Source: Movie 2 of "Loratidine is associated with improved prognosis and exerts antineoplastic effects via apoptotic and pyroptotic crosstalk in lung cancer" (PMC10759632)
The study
The authors ask whether loratadine, a common antihistamine, affects lung cancer, using patient records, cultured lung cancer cell lines, RNA sequencing and mouse tumour models.

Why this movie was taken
It is part of a scratch wound assay with live cell imaging, used as a functional test of cell migration and cell status. Movies 1 and 2 are of A549 human lung adenocarcinoma cells. The file has no descriptive caption; being second of the pair, it is probably the loratadine-treated culture rather than the control (DMSO solvent in the related experiments), but this is not stated. The dose is not given for the movie; this part of the paper concerns moderate doses (around the IC50). Single panel, greyscale transmitted light, with no fluorescent marker described. The cell-free vertical band is the scratch. The printed clock (h:min:s) runs from 0:00:00 to 72:00:46. The scale bar appears to read 1000 µm.

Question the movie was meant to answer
How do the scratch edges, and the shape and state of the cells, behave over about 72 h?

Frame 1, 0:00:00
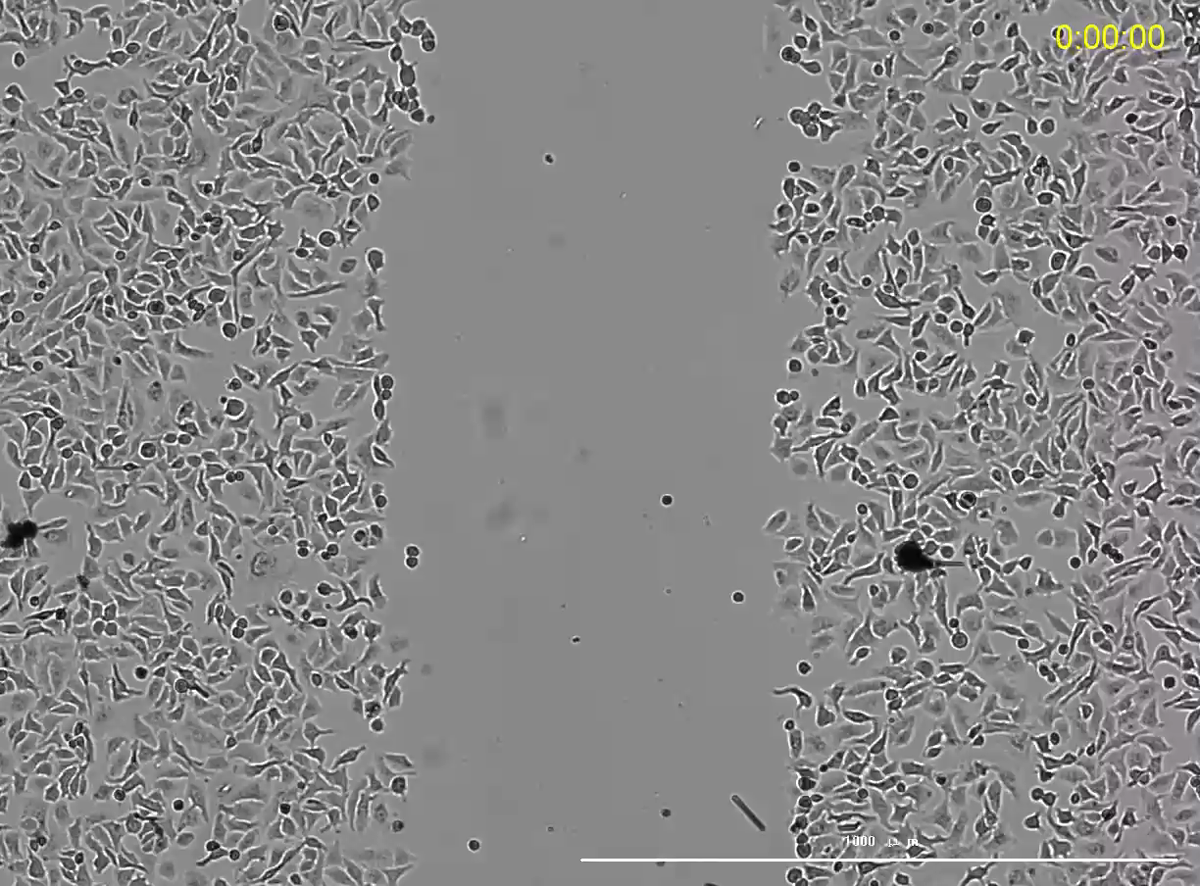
These A549 lung adenocarcinoma cells form an adherent epithelial sheet that has just lost a strip of cells, leaving two facing edges about 640 µm apart by the 1000 µm bar. In such wounds, edge cells freed from contact on one side normally polarise: Rac- and Arp2/3-driven actin pushes out lamellipodia, integrin adhesions grip the substrate, and myosin pulls the rear forward. Followers may move with them through cell-cell junctions, though A549 cells often migrate rather individually. Over 72 h, division can also fill the gap, so closure alone does not measure motility. The experiment asks whether the cells, probably under loratadine, can still advance and also stay spread, attached and alive.

At time zero most cells look viable and attached, spread into polygons and spindles. The sheet is not confluent; bare patches separate many cells, so space to spread exists behind the edges too. The margins are fairly straight, with no broad lamellipodia yet reaching into the gap, as expected before a migratory response. Scattered round, refractile cells could be mitotic, loosely attached or dying; those along the cut were perhaps loosened by scratching. This is the baseline for later rounding or loss. Two opaque bodies, one bearing a needle among the cells on one side and one at the far side of the opposite sheet, are not cells, nor is a thin dark rod beside the wound; their origin is unknown.

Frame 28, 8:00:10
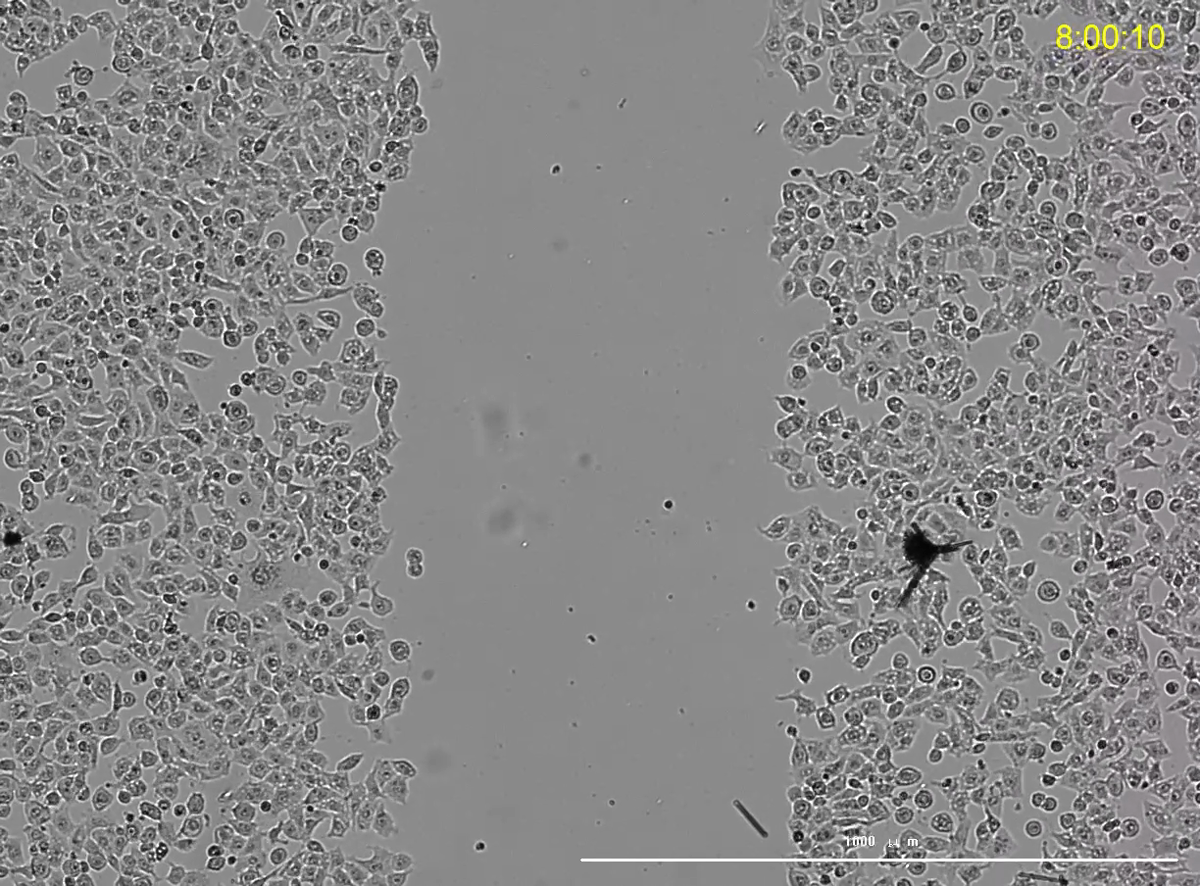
The A549 cells are not mounting a migratory response. Over 8 h neither edge measurably advances (the gap changes by less than about 20 µm), no sustained lamellipodia enter the gap, and most cells hold their places, so polarised protrusion and traction are probably impaired. Early lag alone is less likely: in the paper's companion A549 movie, probably the control though unlabelled, the gap has already narrowed by about 45–50 µm at 8 h. Cell state changes too. Many spindles shorten into rounder or blunt polygonal cells with conspicuous nuclei and granular, vacuole-like cytoplasm; this begins by about 2 h, is widespread by 4 h and then persists, and the companion cells stay mostly smooth spindles and polygons. A focus shift may exaggerate the lost bright outlines, but not the rounded, granular cells.

This suggests early stress, perhaps with lysosomal vacuolation, since loratadine is a cationic amphiphilic drug, a class that accumulates in lysosomes (PMC9989825). Apparent swelling could also precede lytic death, but nothing here reports membrane rupture, and most cells remain attached.

The needle-bearing body grows a second long needle from about 5 h, while the opaque body in the opposite sheet loses more than half its dark area. Growth of one and shrinkage of the other fit crystals exchanging material through the medium, plausibly drug, though the second lies at the edge of view. The companion movie shows no such bodies, which modestly favours the treated culture here.

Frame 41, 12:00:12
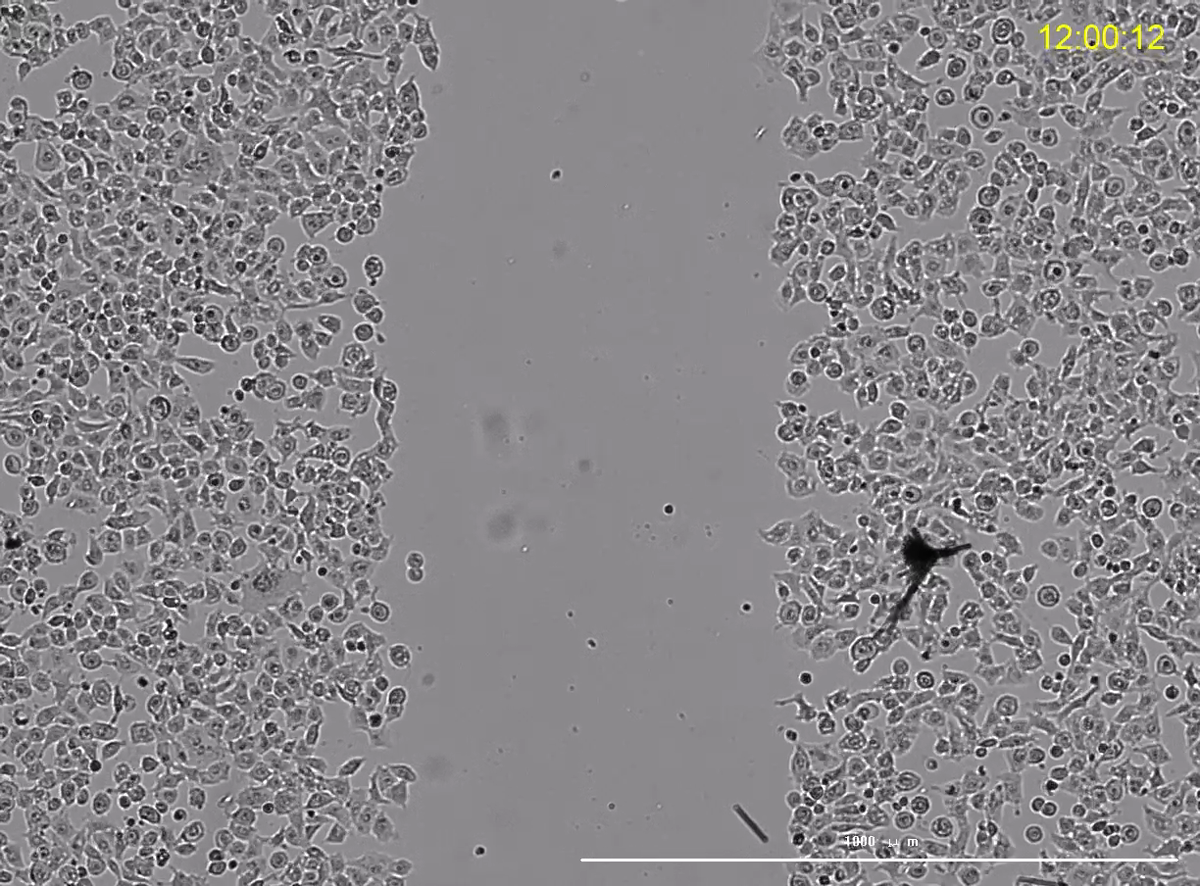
The A549 cells have settled into a stalled, largely attached state. By 12 h both wound edges still follow nearly the same outlines as at 8 h, and the few cells at the margin stay put without sustained protrusions. A simple delay before migration now looks less likely, and impaired protrusion, adhesion turnover or energy supply is more probable: the companion A549 movie, probably the control though unlabelled, has narrowed its gap by roughly 70 µm at this time.

Several large round cells near the crystal keep their shape and position for the full 4 h. Ordinary mitotic rounding usually lasts about an hour, so these are probably stressed, dying or arrested cells. A few neighbours contract or reshape, but there is no mass blebbing or detachment. Residual adhesion therefore persists without productive movement, and attachment alone does not establish viability.

The crystal's lower needle lengthens by roughly 50 µm, mostly between 11 and 12 h, and reaches a large round cell, while the opaque body in the opposite sheet keeps shrinking. This supports continuing crystal growth, perhaps fed partly by dissolution elsewhere, although adhering debris may contribute, and the composition remains unknown.

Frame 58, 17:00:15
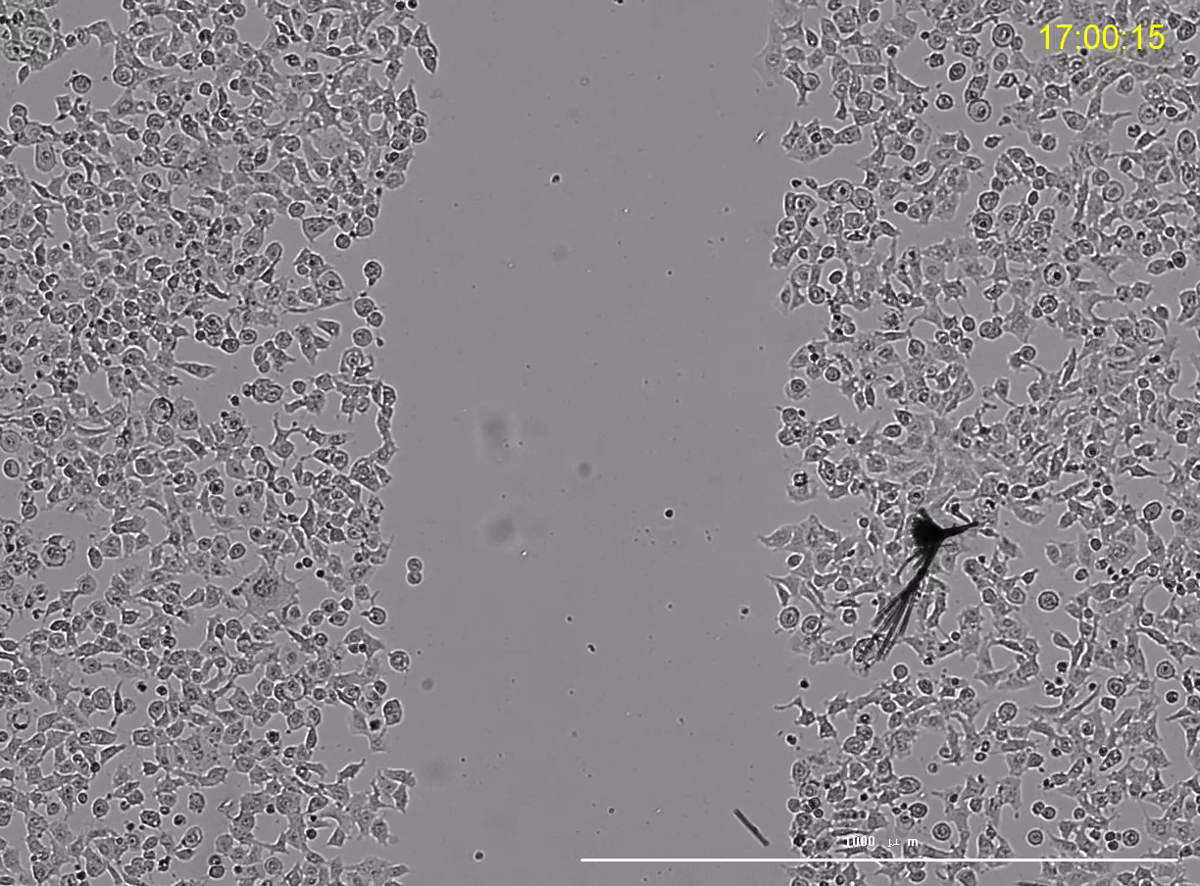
The A549 cells regain some shape dynamics but still do not migrate. Between 12 and 17 h, several stubby cells around the crystal become flatter and more angular, drawing out pointed ends with concave sides between them, while neither wound margin advances; if anything, the gap widens by some 20 µm as edge cells pull in. Those outlines suggest contractile actin pulling between a few adhesions, so these cells are probably alive, and some may be partly re-spreading. Retraction onto residual adhesions would look similar, and fits the margins better. The 12 h picture of a settled state was therefore too static, and imminent lysis looks less likely for these cells. Others do not recover: a large round cell beside the crystal has now kept its shape for over nine hours in all, reinforcing stress or arrest over mitosis.

The crystal's lower arm splays into a fan of needles, mostly by 14 h, and its body then shifts roughly 40 µm away from the tips, perhaps pushed by continued growth. Needles overlap the round cell below, but this projection cannot show whether they pierce it. The opaque body in the opposite sheet has meanwhile shrunk almost to nothing, so if both are drug, the growing needles need not lower the dissolved dose.

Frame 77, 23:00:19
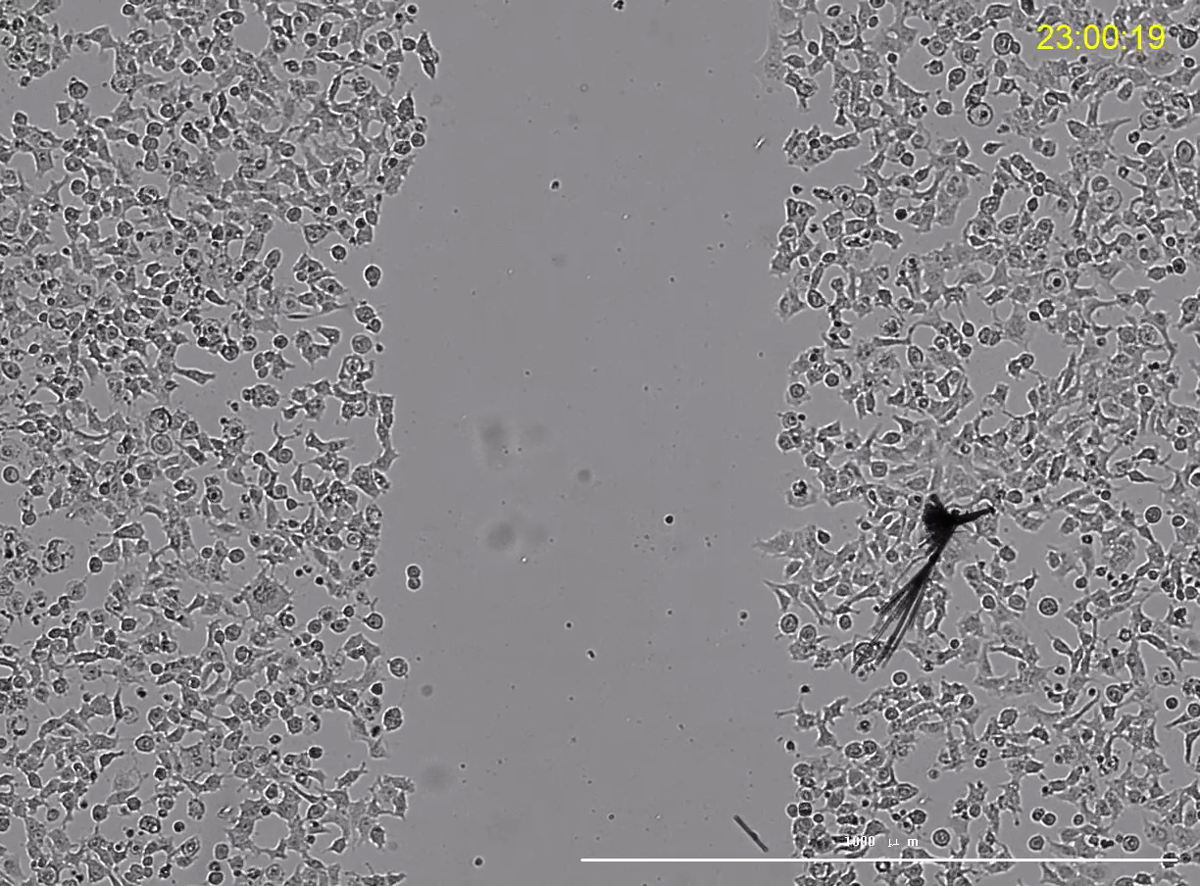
The A549 cells still behave as a stationary, contractile population: they keep changing shape, but this produces no net advance. At 23 h both wound margins remain where they were at 17 h, with no sustained lamellipodia in the gap. Behind them, many cells are angular or star-shaped with pointed corners, consistent with actomyosin tension on a few retained adhesions. Continuing shape change argues against wholesale death, while the absence of advance fits poor coupling of contraction to protrusion and adhesion turnover.

Cell fates differ. One large round cell beside the crystal has now persisted for over fifteen hours, making ordinary mitosis still less likely and arrest or stress more so. Between the crystal and the wound, a previously angular cell appears to have become compact and dense; mitotic rounding or early death could explain it.

The crystal body drifts another 25 µm or so away from its needle tips, gradually. The round cell beneath the needles keeps its outline, so the overlap has produced no visible collapse.

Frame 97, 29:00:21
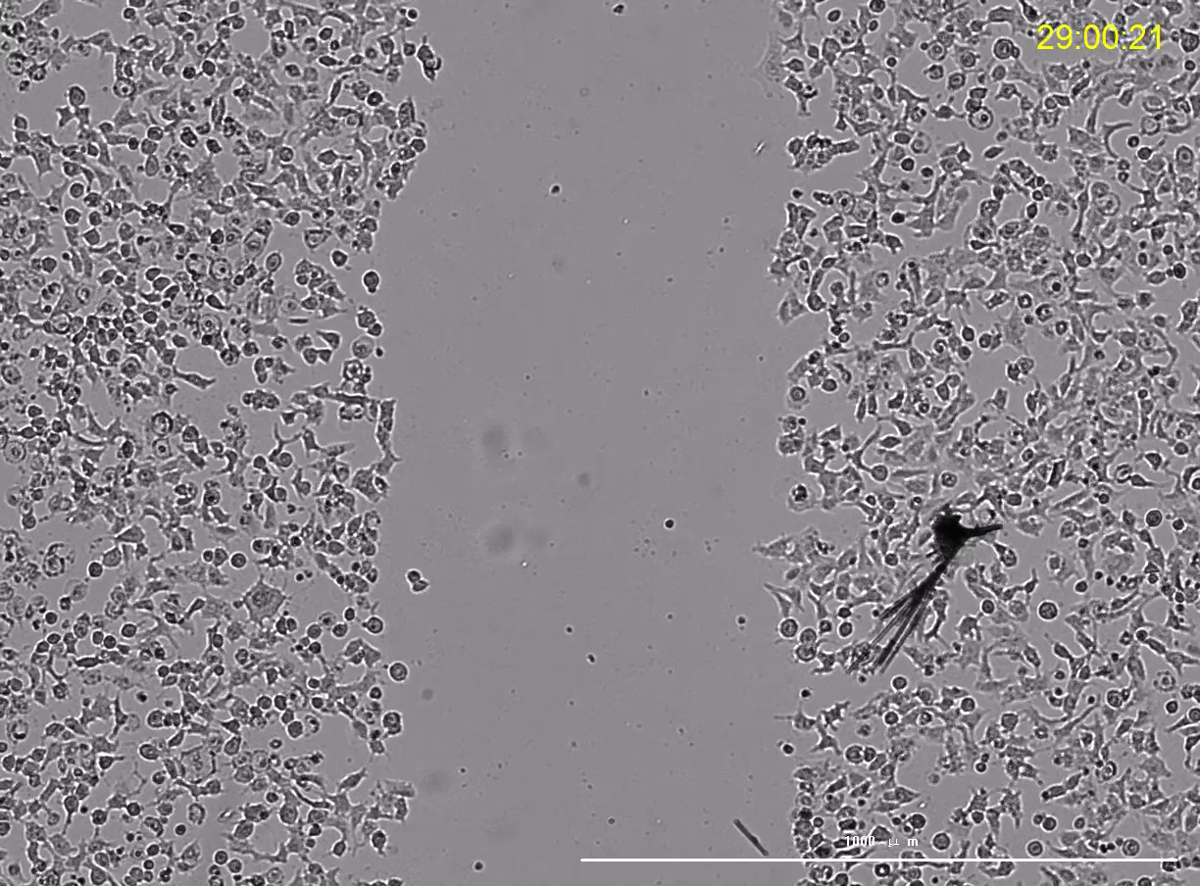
The A549 cells shift from star-shaped tension toward retraction and rounding, while migration remains stalled. Neither wound margin advances through 29 h. Above the crystal, broad flat cells contract, mostly after 26 h, leaving narrow processes and rounder bodies with more bare substrate between them. Actomyosin tension probably now exceeds the grip of weakening adhesions; mitotic rounding could explain single cells, but not the thinning of several neighbours. A slight focus change may sharpen these outlines without explaining the lost spread area.

Between the crystal and the wound, the compact dense cell is round at 24 h and broken into dark clumps by 26 h, which favours death, perhaps apoptosis, over mitosis. The large round cell under the needles loses its clear outline, from about 26 h, so its earlier integrity has not lasted. Collapse is plausible, but needle overlap hides the cause.

The crystal body swings roughly 20 µm, mostly after 24 h, away from the wound and back down toward the level of its lower tips, reversing part of its earlier drift; retraction of attached cells or further growth could drive this.

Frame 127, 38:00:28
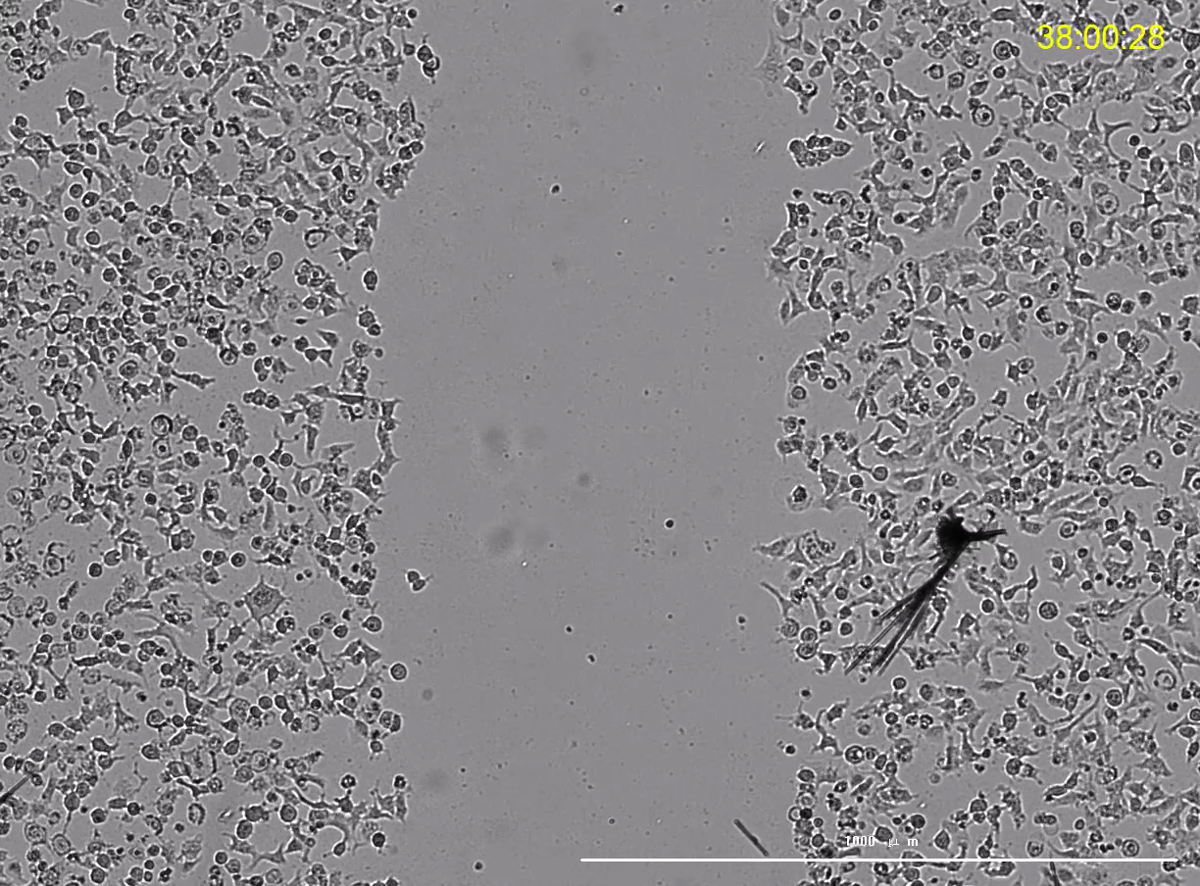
The A549 population drifts further toward rounding and death, still without migrating. Neither wound margin advances through 38 h; small retractions of edge cells leave the gap, if anything, slightly wider. Around the crystal, several angular cells gradually become compact, dark and round, and the elongated cell beside the needles draws into a round body with a thin tail. Weakening adhesion under continued contraction would produce this; some could be mitoses, but the long-lived large round cells nearby remain unchanged. At least one nearby cell instead changes from round to angular, so the response remains uneven.

The broken cell between crystal and wound stays a knobbly clump, and the broad granular cell touching it breaks up into small lobes by about 35 h. Just below, another cell rounds up by 32 h and is in dark, unequal pieces by 35 h, which fits apoptotic fragmentation better than division into two daughters. Death is therefore spreading to several cells here. Under the needles, the cell is now only an irregular, granular outline, consistent with collapse. There is no sheet-wide detachment.

A549 cells typically double in about a day, yet the bare patches do not visibly fill, as they do in the companion A549 movie, so proliferation is probably restrained or offset by death.

The crystal body shifts only about 10 µm, so its movement has slowed. A long needle appears at the far edge of the opposite sheet between 29 and 35 h, either newly formed or drifting in.

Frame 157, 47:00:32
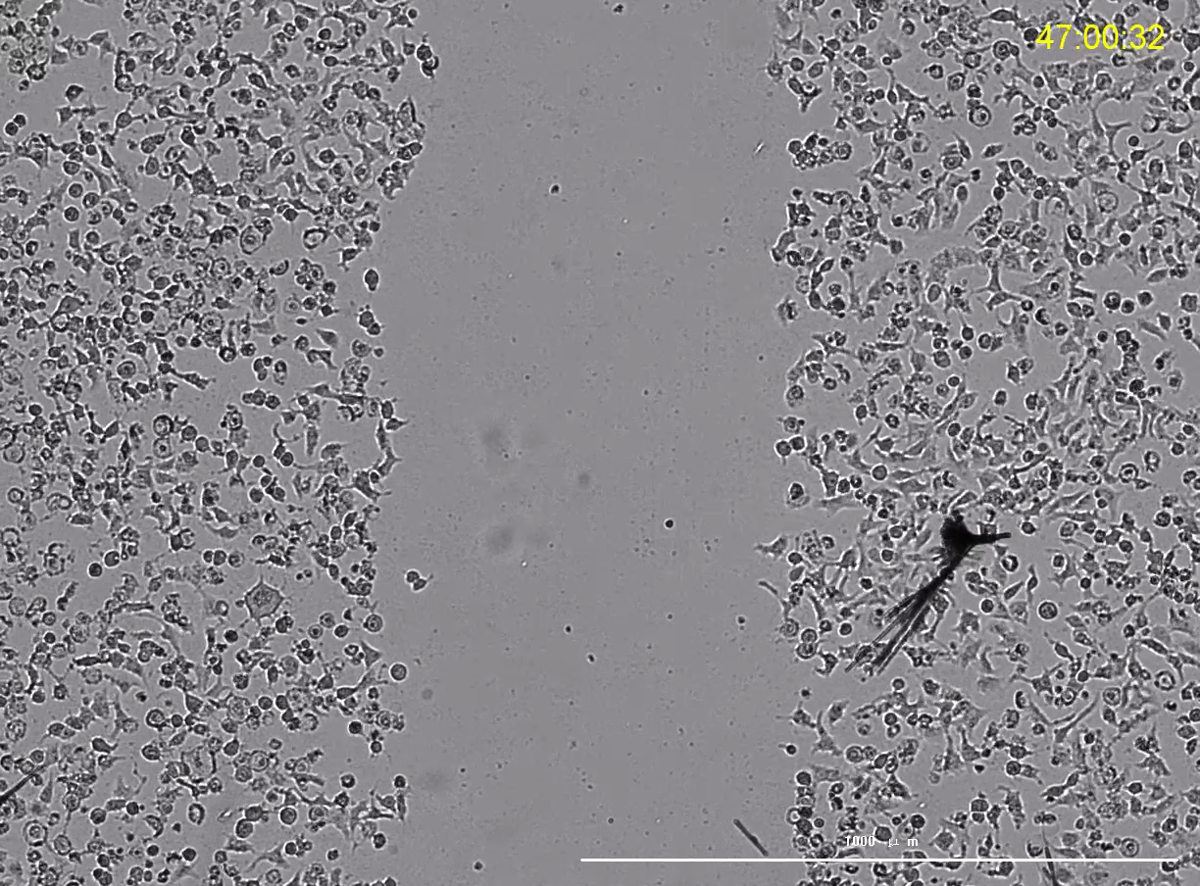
The A549 sheet keeps losing spread cells to rounding, slowly and unevenly, and migration is still absent: neither wound margin advances through 47 h. Beside the crystal, several angular cells become round and compact, and two bodies joined by a thin process separate into short spindles. Late division could look like this, but loss of contact between retracting neighbours fits the surroundings better. Farther above the crystal, several dark, round cells seen by about 42 h remain round at 47 h, which is too long for ordinary mitosis and points to stress, arrest or death.

Other cells stay star-shaped and anchored, so the loss of adhesion is not synchronous. Between crystal and wound, the cell that broke into clumps draws together by about 41 h into one small compact body, as a dying cell's remnant would, while its lobed neighbour stays in place almost unchanged. A third cell close by, still angular at 41 h, is round by 47 h.

Under the needle tips a rounded contour appears again, smaller than the original cell, so simple collapse is less certain; it could be a shrunken remnant or a neighbouring cell. The crystal body shifts only about 10 µm, while short side needles become more obvious, consistent with slow continued precipitation.

